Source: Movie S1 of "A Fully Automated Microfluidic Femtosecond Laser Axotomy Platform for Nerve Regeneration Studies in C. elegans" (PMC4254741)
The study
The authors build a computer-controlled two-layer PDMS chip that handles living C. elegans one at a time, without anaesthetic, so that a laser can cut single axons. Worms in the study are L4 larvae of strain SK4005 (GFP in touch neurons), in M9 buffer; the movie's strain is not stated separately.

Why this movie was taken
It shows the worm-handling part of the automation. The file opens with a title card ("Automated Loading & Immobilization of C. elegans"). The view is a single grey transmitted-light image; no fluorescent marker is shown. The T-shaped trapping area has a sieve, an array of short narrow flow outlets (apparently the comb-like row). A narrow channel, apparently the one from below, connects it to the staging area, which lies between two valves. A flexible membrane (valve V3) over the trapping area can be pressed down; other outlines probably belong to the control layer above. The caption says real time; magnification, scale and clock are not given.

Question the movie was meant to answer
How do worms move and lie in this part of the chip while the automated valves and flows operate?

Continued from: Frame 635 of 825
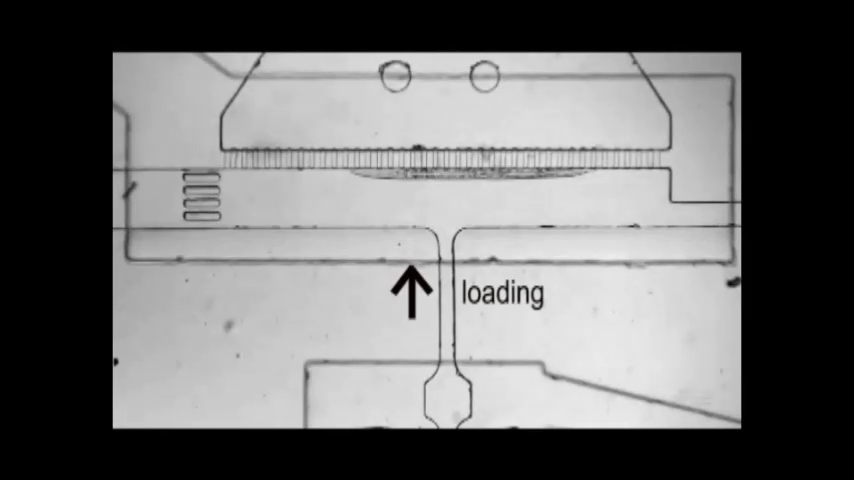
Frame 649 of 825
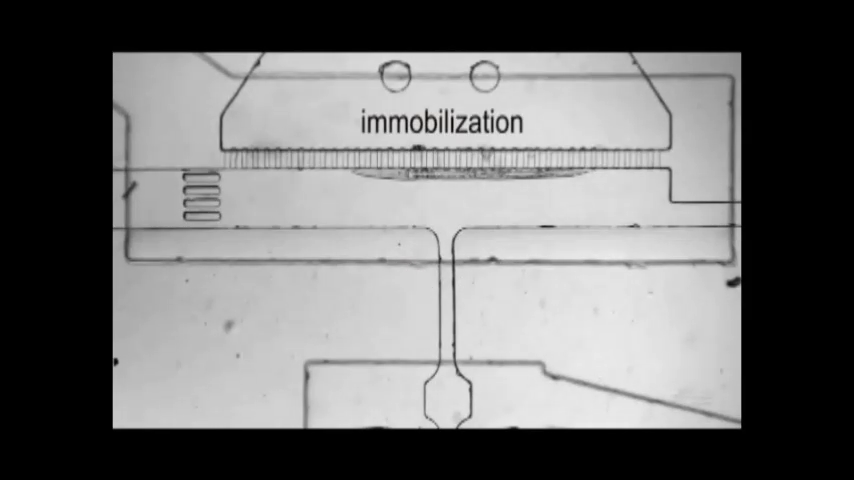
The third worm stays held along the sieve and has not yet been visibly squeezed, although "immobilization" has replaced "loading". Its body does not lengthen, the gut granules do not spread or pale, and the chamber outlines stay put, so suction is probably still the main restraint. Its stillness now spans about 30 frames, roughly a second at an ordinary video rate and long enough for a free swimmer to complete about one bend. The paler end may draw in very slightly as the flank beside it rounds out. That could be a small muscle contraction or settling against the gaps, but it is close to the limit of what can be resolved.

That end has a clear taper that meets the dark granular body at a fairly sharp border. In C. elegans the pale pharynx joins the granule-rich intestine this way, so this is probably the head, though the pharynx itself is not resolved.

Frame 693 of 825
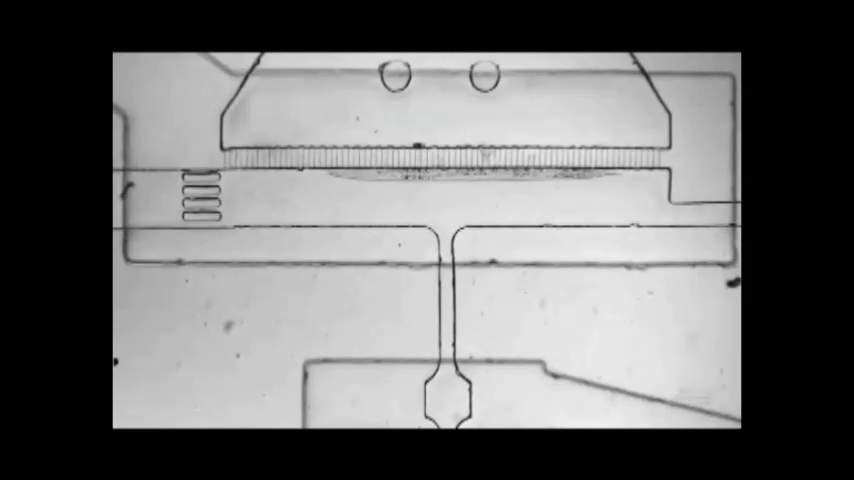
The membrane squeezes the third worm, releases it and squeezes it again, the same sequence both earlier animals went through. At the first press both ends advance by similar amounts and the visible body becomes about 18% longer, just as the chamber outlines shift. Six frames later it recoils almost completely to its earlier length, and 12 frames after that a second press lengthens it by about 22%. The free flank hardly moves outward, and the dark gut granules spread and pale, consistent with tissue displaced from the body's depth moving mainly lengthwise. Near-symmetric lengthening argues against crawling or sliding, which would move both ends the same way.

The near-complete recoil shows that the body wall is still elastic after the first press. The stretch is smaller than the second worm's roughly 40%. Body size, membrane pressure or how visible the tips were beforehand could explain this, so it need not mean a stiffer body.

Between the presses the probable head end draws in slightly, by 1-2% of body length, perhaps through late elastic recovery, weak muscle contraction or settling. After the second press the body holds its new length for at least 24 frames without bending or recoil, so its elasticity again probably balances the load. The label goes, but the worm does not respond.

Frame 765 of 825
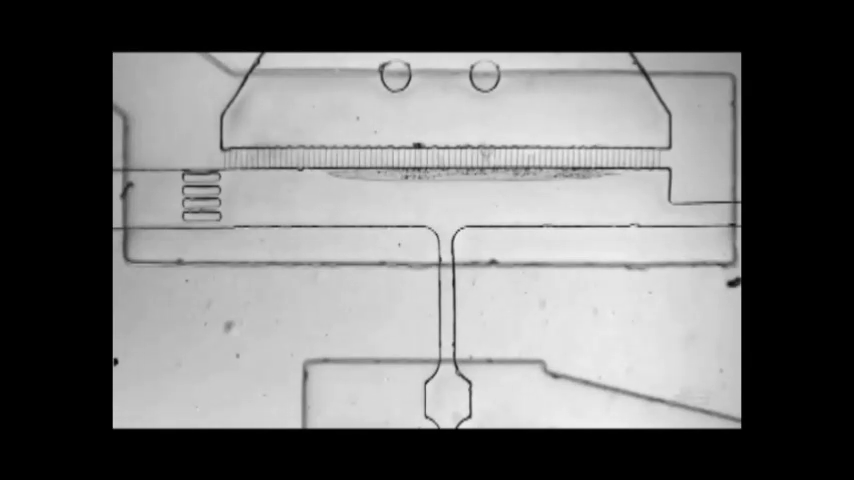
The third worm stays locked in its stretched form for another 72 frames, so compression and body elasticity still balance. Both tips, the free flank and the gut granules keep their places. With the frames since the press, the hold exceeds 90 frames, about as long as the second worm's and, at ordinary video rates, enough for several swimming bends.

The granules are useful here because the intestine lies loose inside the body wall and is usually shifted when body-wall muscles shorten. Their fixed pattern suggests that any contraction is too weak to move the tissue; their slightly crisper look now is within what video compression can produce.

In other work, touch neurons evoke reversals within about a second of a stimulus, so any such command is probably either blocked mechanically or not issued. This view cannot tell which. Slower rhythms, such as the defecation contractions roughly every 45 seconds in feeding worms, would probably be missed in so short a hold.

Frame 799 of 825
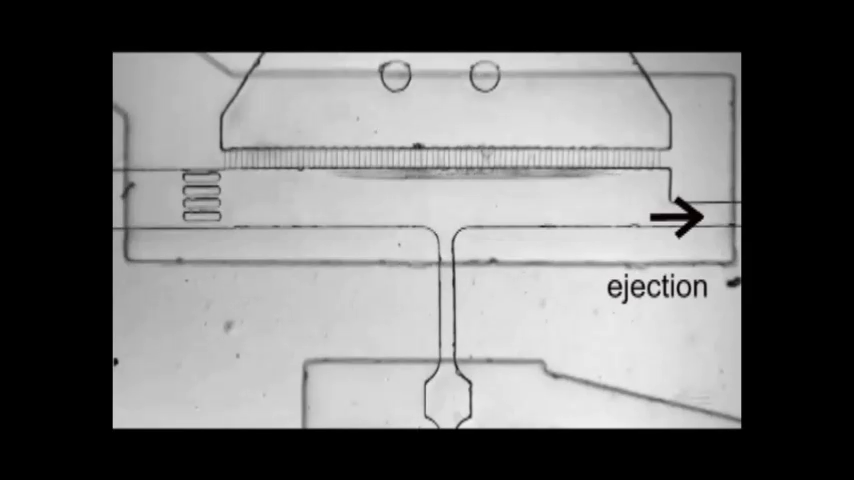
The third worm is caught just as its restraint changes, a stage missed in both earlier ejections. It keeps its stretched form and granule pattern for most of the interval, even after the "ejection" label appears, so its elasticity balances the load almost to the end. Then, in a single step, the chamber outlines move roughly half the distance they moved at earlier releases, so the membrane is probably caught partway through lifting.

In the same step the gut granules smear into lengthwise streaks, the body looks narrower, and both ends draw in slightly, the one farther from the outlet a little more. The streaks fit fast lengthwise movement as sliding toward the outlet or elastic shortening begins, blurred within one camera exposure. The same streaked view then stays unchanged to the current frame. A body moving that fast could not hold a blur, so the file probably repeats one camera image, and the tip positions may mix pressed and released moments. The flank stays along the sieve without a bend, so nothing yet points to active swimming. If flow is taking over, the worm should soon be swept out.

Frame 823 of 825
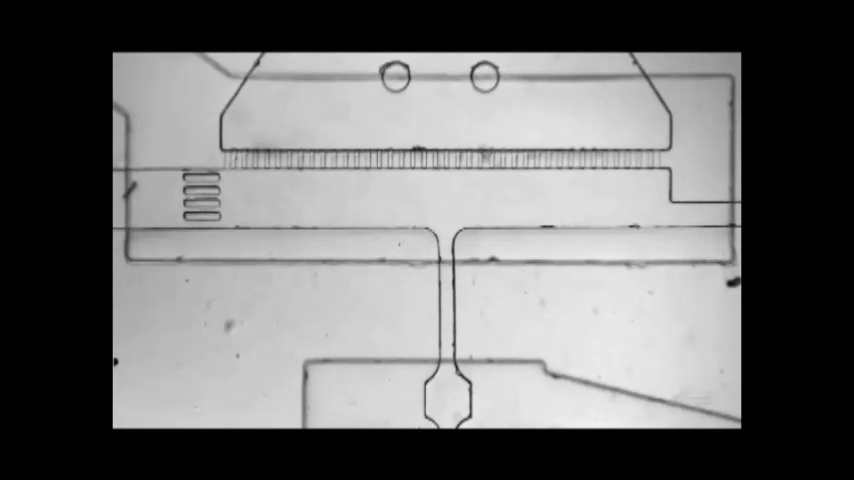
The third worm leaves as a passenger, as flow was expected to make it. The streaked view of it along the sieve is still there at the start, and by the next new view it is gone. Since that view seems to be one repeated camera image, the exit took at most about 0.3 s at an ordinary video rate. To exit by the labelled outlet, its trailing end would have to cover more than one body length in that time, far faster than the roughly 0.12 mm/s of C. elegans swimming in bulk liquid (PMC2430527), although the passage itself is not seen. This makes early sliding a likelier source of the lengthwise streaks in the gut granules, but elastic recoil may have contributed. The chamber outlines complete the second half of their shift as it goes, then settle, so the membrane has probably lifted fully.

No worm returns, and no tissue is left on the gaps, again only weak evidence against gross rupture. Across three cycles, posture and travel were apparently set by flow, and each worm was pressed, released and pressed again, then held without bending. No animal is seen bending after its final release, so recovery of nerve and muscle function remains untested.

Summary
Each *C. elegans* is a flexible, pressurised tube whose elastic cuticle and body-wall muscle are restrained from outside. The movie shows three handling cycles, with times as frames because no clock is shown. Worms appeared straight along the sieve at frames 125, 365 and 615, each between two successive views, so flow probably carried them. At those moments the chamber outlines and an outline across the staging area shifted together, as if the membrane lifted and the inlet valve opened. Each worm then shortened by about 3–6% over the next 34 frames, without bending.

The membrane then probably squeezed each body twice, with a 12-frame release between: press, release and press at 161, 167 and 179; 401, 407 and 419; 651, 657 and 669. Final lengthening was about 27%, 40% and 22%, and each worm recoiled almost or partly to its earlier length in between. The gut granules spread and paled as tissue moved mainly lengthwise. Each outline then held for about 94, 104 and 124 frames, its elasticity apparently balancing the load, though the first worm's gut contents slid about 2% of body length near frames 251–257. The worms vanished by 275, 525 and 803, probably flushed out. Whether they were three different animals is unknown.

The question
Mostly for the trapping area. Worms lie straight along the sieve, apparently set by flow, and no swimming bend is seen. Frames 125–159, 365–399 and 615–649 show worms probably held by suction alone; 211, 493 and 765 show the stretched, compressed state. Frames 795–801 show one blurred view of a release. The membrane also presses the empty chamber before each loading (121, 335–363, 587–613). Passage through the narrow channel, the turn onto the sieve and the exit are not seen. Outline shifts report membrane and probably valve changes, but flow and force are inferred. Stillness shows effective restraint at this scale, not silent muscles or axon-scale stability.

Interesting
1. Compression lengthens the body by roughly 20–40%, and each worm recoiled between presses, the third almost completely, the second leaving 7–13%. Touch-neuron processes, attached close under the cuticle, may be stretched twice per cycle, perhaps affecting regrowth. I am fairly sure of the lengthening, though flattened tips may exaggerate it; axon strain is a guess. GFP imaging during pressing, with uncut, pressed controls, would test it.

2. All three worms showed no bend for about 34 frames before pressing, yet shortened slightly. Suction may overpower the muscles while the body recovers elastically from the trip, or touch may trigger a weak contraction. The lack of bending is clear; the cause of the shortening is uncertain. Muscle calcium imaging at graded suction, with touch-insensitive *mec-4* and muscle-defective *unc-54* mutants, could separate these.

3. The first worm's gut granules slid toward the outlet-side end, away from the probable head, while its outline and the chamber stayed fixed. The other two held worms did not do this. Muscle contraction under load or passive settling could explain it. The shift is clear, its cause is not. Longer holds at higher magnification, with anaesthetised controls, would help.

